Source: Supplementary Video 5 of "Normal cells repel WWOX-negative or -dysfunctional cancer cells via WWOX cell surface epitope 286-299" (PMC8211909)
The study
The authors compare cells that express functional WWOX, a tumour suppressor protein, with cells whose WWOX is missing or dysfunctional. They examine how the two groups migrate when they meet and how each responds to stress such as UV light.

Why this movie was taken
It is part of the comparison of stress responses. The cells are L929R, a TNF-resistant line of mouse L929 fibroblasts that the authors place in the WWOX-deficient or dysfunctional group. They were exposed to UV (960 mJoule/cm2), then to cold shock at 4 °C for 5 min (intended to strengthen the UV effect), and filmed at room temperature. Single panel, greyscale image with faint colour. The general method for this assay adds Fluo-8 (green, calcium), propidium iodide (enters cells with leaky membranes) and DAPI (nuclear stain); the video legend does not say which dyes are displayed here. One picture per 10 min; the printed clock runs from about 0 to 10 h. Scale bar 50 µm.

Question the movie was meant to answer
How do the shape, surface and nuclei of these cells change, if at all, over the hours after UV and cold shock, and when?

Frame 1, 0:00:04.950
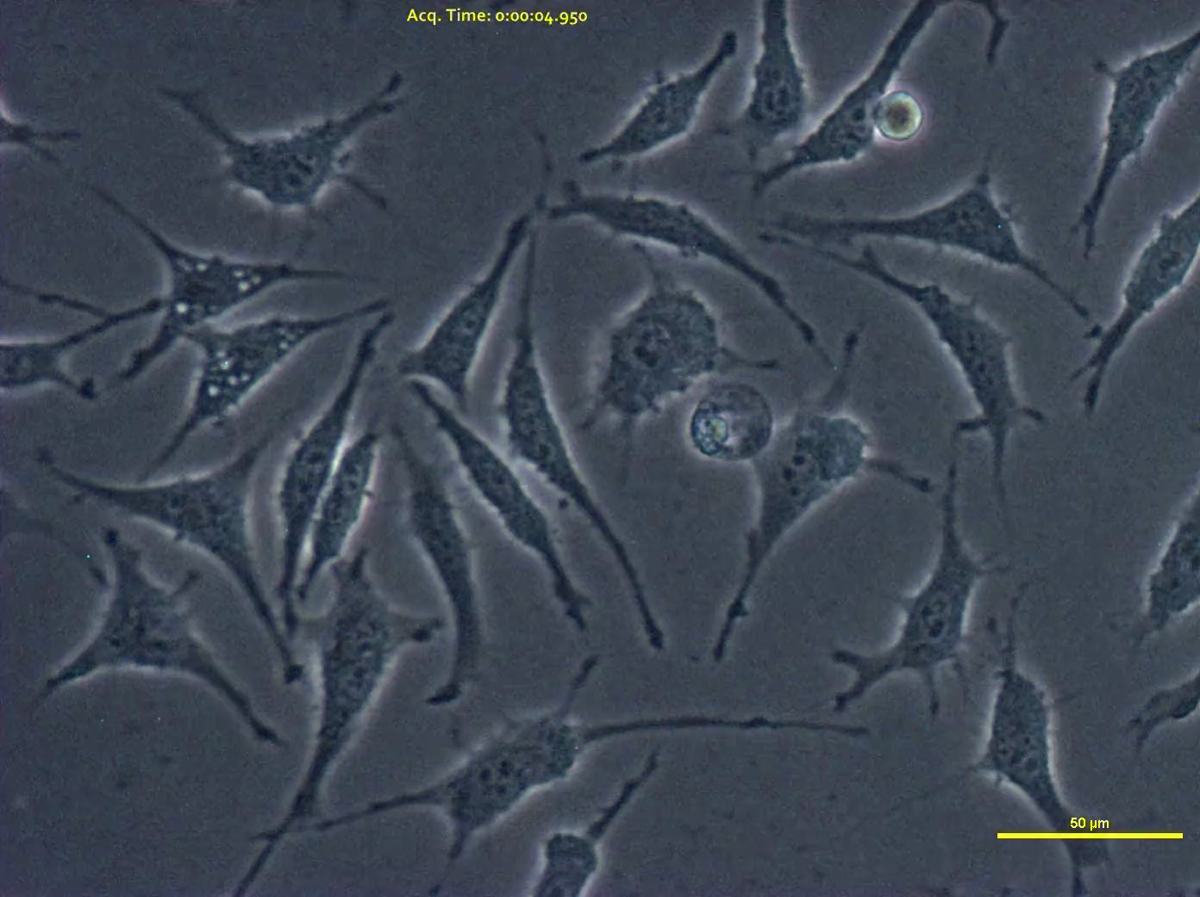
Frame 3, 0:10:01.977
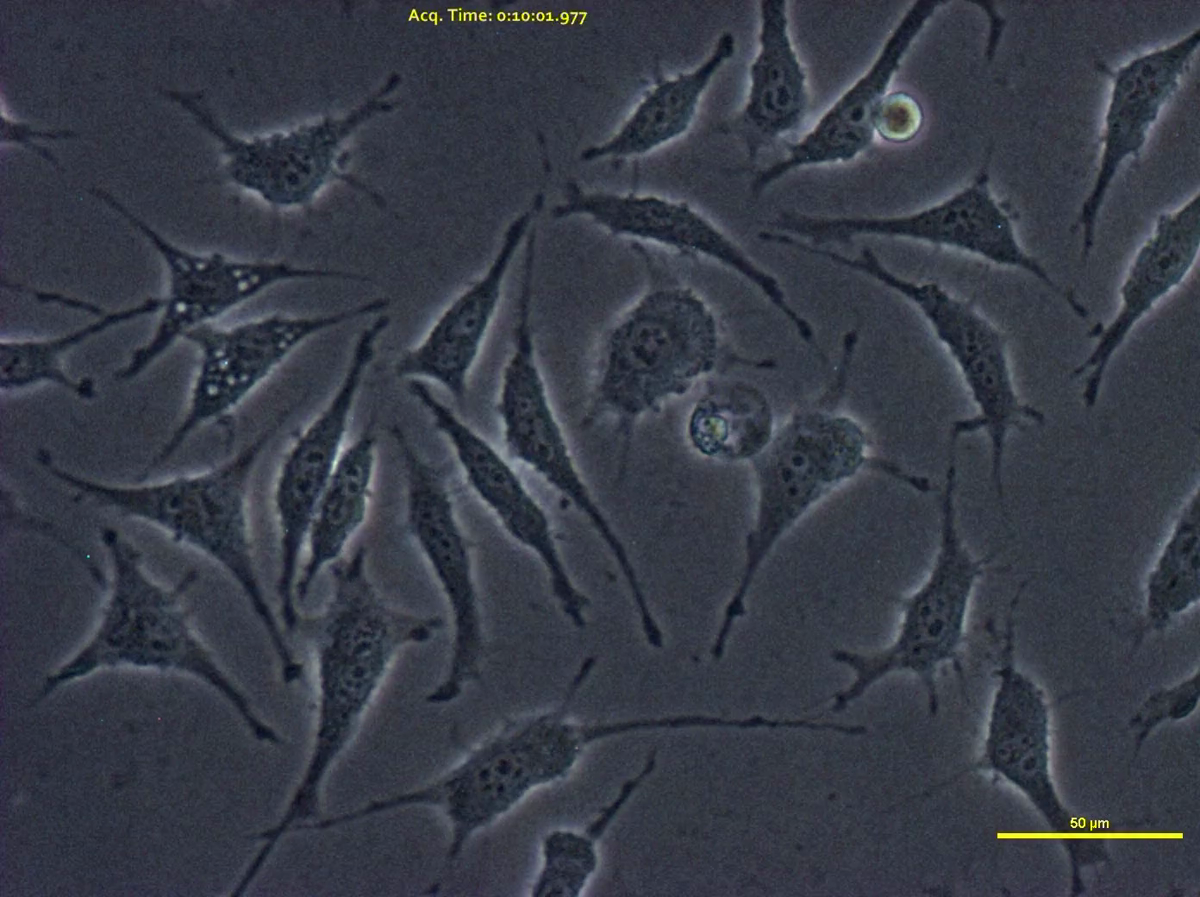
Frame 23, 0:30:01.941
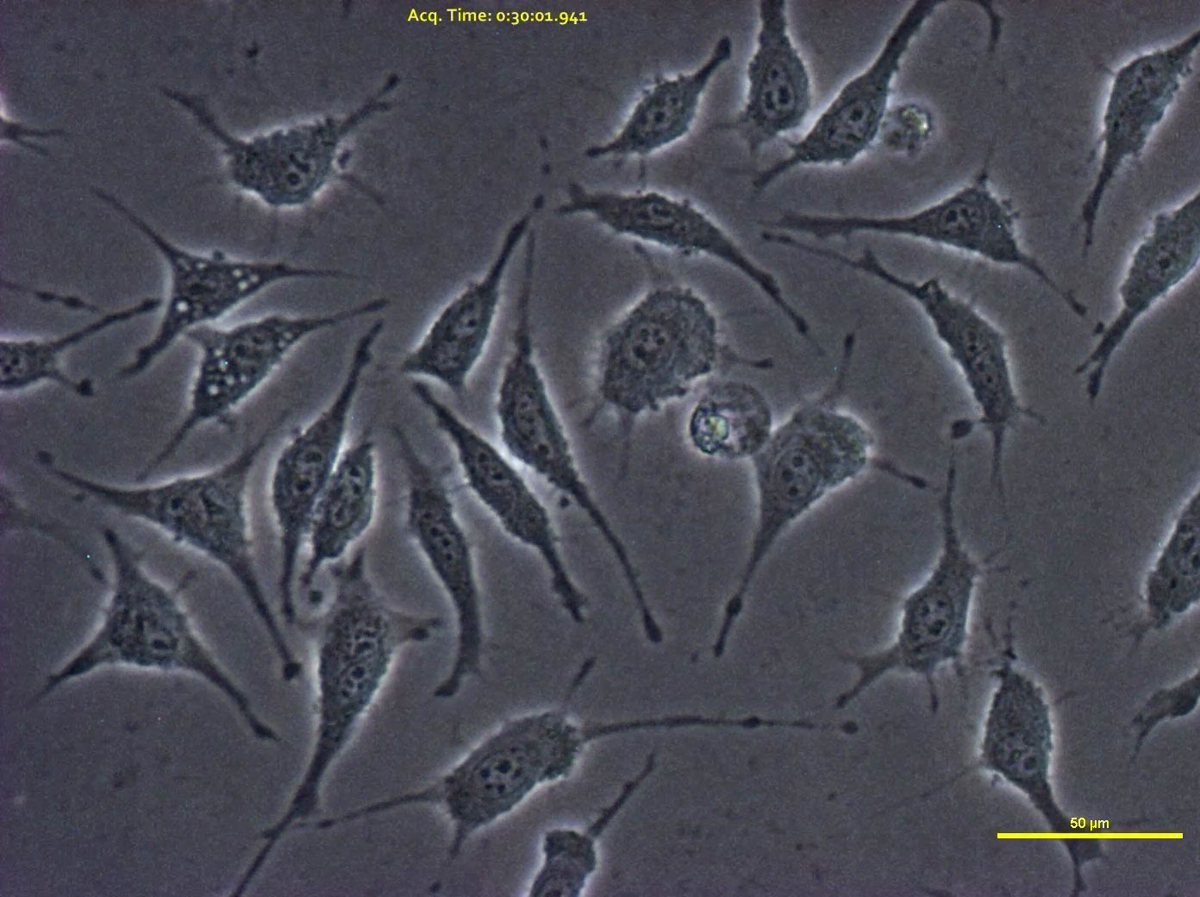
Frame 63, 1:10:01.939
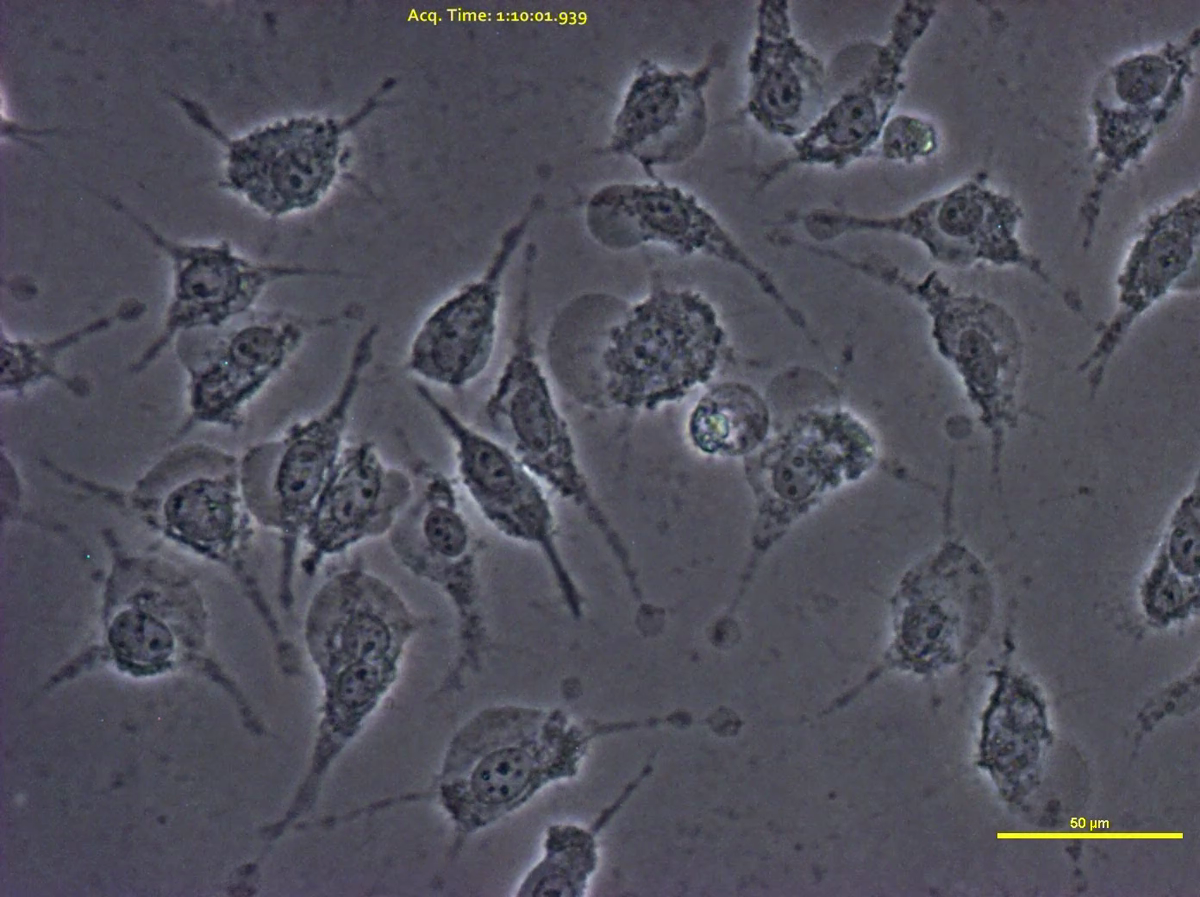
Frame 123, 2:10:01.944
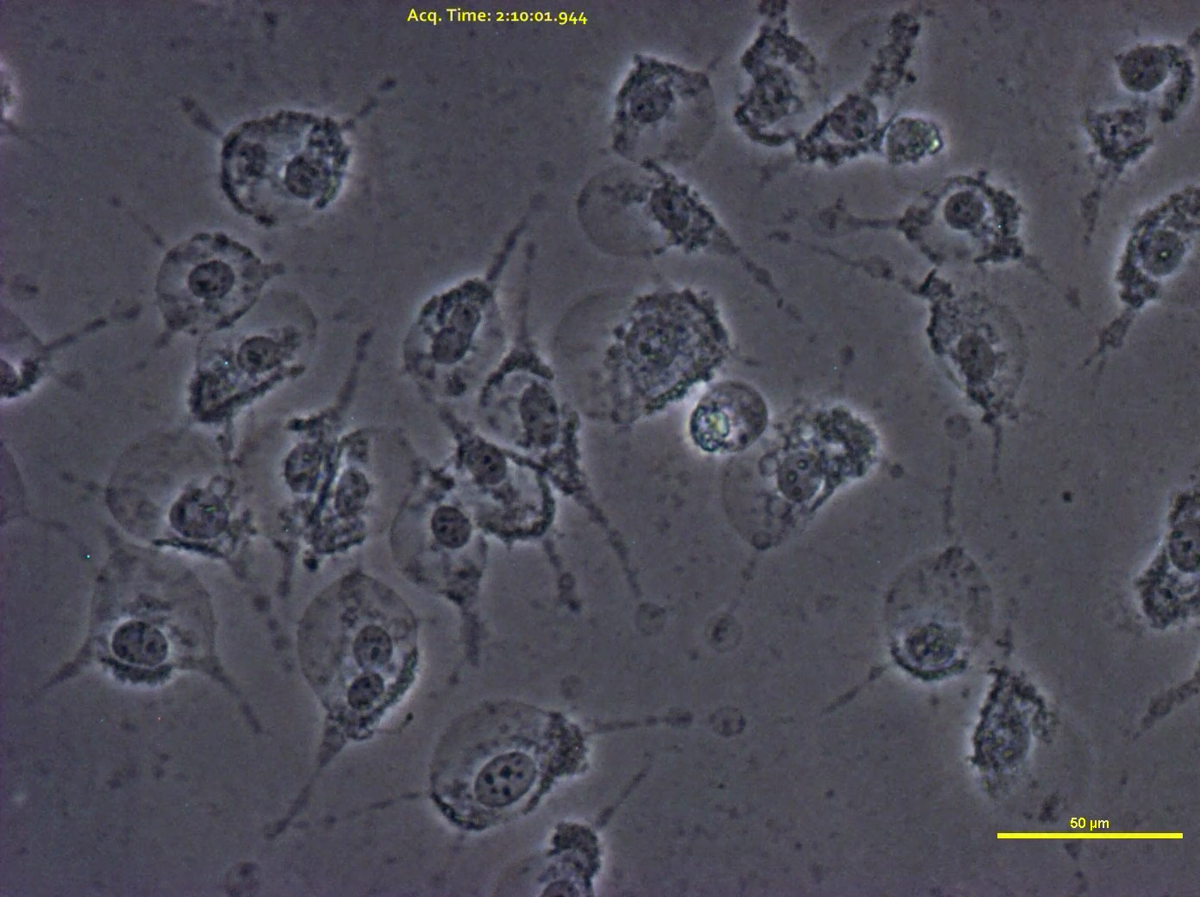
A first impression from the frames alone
Process tips fail first: dark spheres form at many tips before any large cell-body bleb, then turn pale. The frames show small knobs at 0:30, dark round spheres on several unconnected cells at 0:40 (frame 34), and pale, wider spheres by 1:10, when most bodies also carry a large bleb. Cell bodies still look spread at 0:40. Inference: the thinnest compartments fail first, either because of high surface-to-volume ratio or because microtubule and cortex support is lost there first. The change from dark to pale suggests two steps: cytoplasm gathers, then is diluted or lost. The shared timing in separate cells points to an intrinsic delay after the insult. The background does not mention a tip-first stage.

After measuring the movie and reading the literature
Thin arms bead before bodies balloon, sometimes
After UV and a short cold shock, 6 of 26 scored fibroblasts in one movie clearly formed beads on their thin arms at least one 10-minute image before the cell body ballooned or rounded, while 9 ballooned with no bead at an arm tip; the beads then turned pale and most swelled.

What cannot be tested comes first. There is one L929R movie, one image per 10 min, no usable untreated control, no single-insult arm and no cytoskeletal or membrane marker. The cause is therefore untested, and the order is known only to 10 min.

What is seen: between 30 and 40 min the distal parts of several thin arms shorten and gather into round dark beads, 3.4 to 5.7 um across, 7 beads on 6 arms. At that time 0 of 26 scored cells have a large body bleb. Blebs start at 50 min and most come at 60 to 70 min. The knobs noted at 0:30 were already there at 10 min. Drift is negligible.

The claim must be narrowed. Of 26 cells, 6 clearly bead first, 4 show both in the same image, 9 bleb with no tip bead, 5 are ambiguous and 2 have not blebbed by 70-80 min. There is no clear reverse order, but one of the earliest blebs is on a cell with no bead. Three of the six leads are weak in detail: one body only rounds, one has only a small bulge, one has a thin rim at 50 min. The scores are mine, by eye and unblinded. 'Process tips fail first' is not a rule for these cells.

Paling is real: fitted bead contrast falls two- to fourfold, and a bead that formed later faded later. Most beads grow in the fits, and in two of them contrast times area is nearly flat, as dilution predicts. Against this, model-free sums fall 11-46% in all seven beads, and half-maximum size does not grow steadily in four. The unfailed control also lost 31% of its box signal by 90 min. Dilution versus leakage is open.

The likeliest reading is retraction and beading of thin arms, then local water uptake, with the body following or keeping pace. The paper's L929R PI curves rise at about an hour, after UV alone at lower doses, which fits but does not test it. L929S cells under the same insult differ: spheres on sides and ends from the first image, long arms kept.

The paper does not describe the beads in the passages read. Fig. 1n shows them on one cell at 120 and 140 min, together with body change. The nearest opened paper, PMC4480731, describes bubbles from the nucleus. What is left as new is small: beads up to 50-63 um from the nucleus, before the body bleb, in 6 of 26 cells. Such beads are unlikely to come from nuclear gas, which the authors suggest for explosion; the body bleb's origin is not tested.

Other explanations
1. Ordinary retraction of process ends; the lag to the body bleb is incidental. About 22%. For: a two-pronged foot simply retracts at 30-40 min; knobs pre-exist. Against: beads also form along a process, then swell.
2. Arms and bodies fail together and beads are seen sooner. About 13%. For: 10-min sampling, 4 ties, thin rims and granularity at 50 min. Against: 0 of 26 large blebs at 40 min; 6 leads, 0 clear reversals.
3. Nuclear gas or bubble as source of these beads (the authors' suggestion for explosion). About 2%. Against: beads arise from process material, up to 50-63 um from the nucleus, and are dark like cytoplasm.
4. Display, focus or drift artefact. About 3%. Against: drift <=0.3 px; unfailed tip keeps peak contrast to 70 min. For: that tip drops to 0.49 at 90 min and its box loses 31%, so a small display share cannot be excluded.
Separate question, not in the total: paling by leakage as well as dilution is possible, strongest in D, which hardly grows.

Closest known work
Nearest opened: PMC4480731 (matched passages), same laboratory and insult, L929 included; one bubble per cell from the nucleus, separated from membrane blebbing; no process beads in the passages read. PMC10657445 (opened, passages): MEFs in regulated necrosis swell (oncosis) and swelling activates NINJ1; same swelling-then-leak logic, no process beads in the passages read. PMC6895976 (opened, passages): 4T1 sphere 'explosion' after ceritinib. PMC6131297 (opened, passages): axon diameter review; the passages returned did not settle beading. Abstract only: PMC12502544 (dendritic beading in neurons), PMC3513597 (oncosis and blebbing review), PMC8293990 (cytoskeletal depolymerisation, swelling and blebs in astrocytes). Pearling of fibroblast tubes after actin disruption is from memory; checks did not retrieve it. Left as new: the bead-before-bleb order in 6 of 26 L929R cells after UV/cold shock.

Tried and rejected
Threshold segmentation: lost pale rims, so bead sizes looked constant or shrinking and integrated signal fell; replaced by disc fits. Disc fit of C from 70 min locked on to an internal dark granule, so C is not used for growth. Box test of whether a bead holds all the collapsed process: darkness fell in bead boxes (B 335 to 237, C 314 to 235, 20 to 40 min) and in the control (378 to 337), so conservation is not shown. Video 2 as untreated control: too coarse. Video 4 as a repeat: different pattern. 'Knobs at 0:30 are the first sign': rejected.

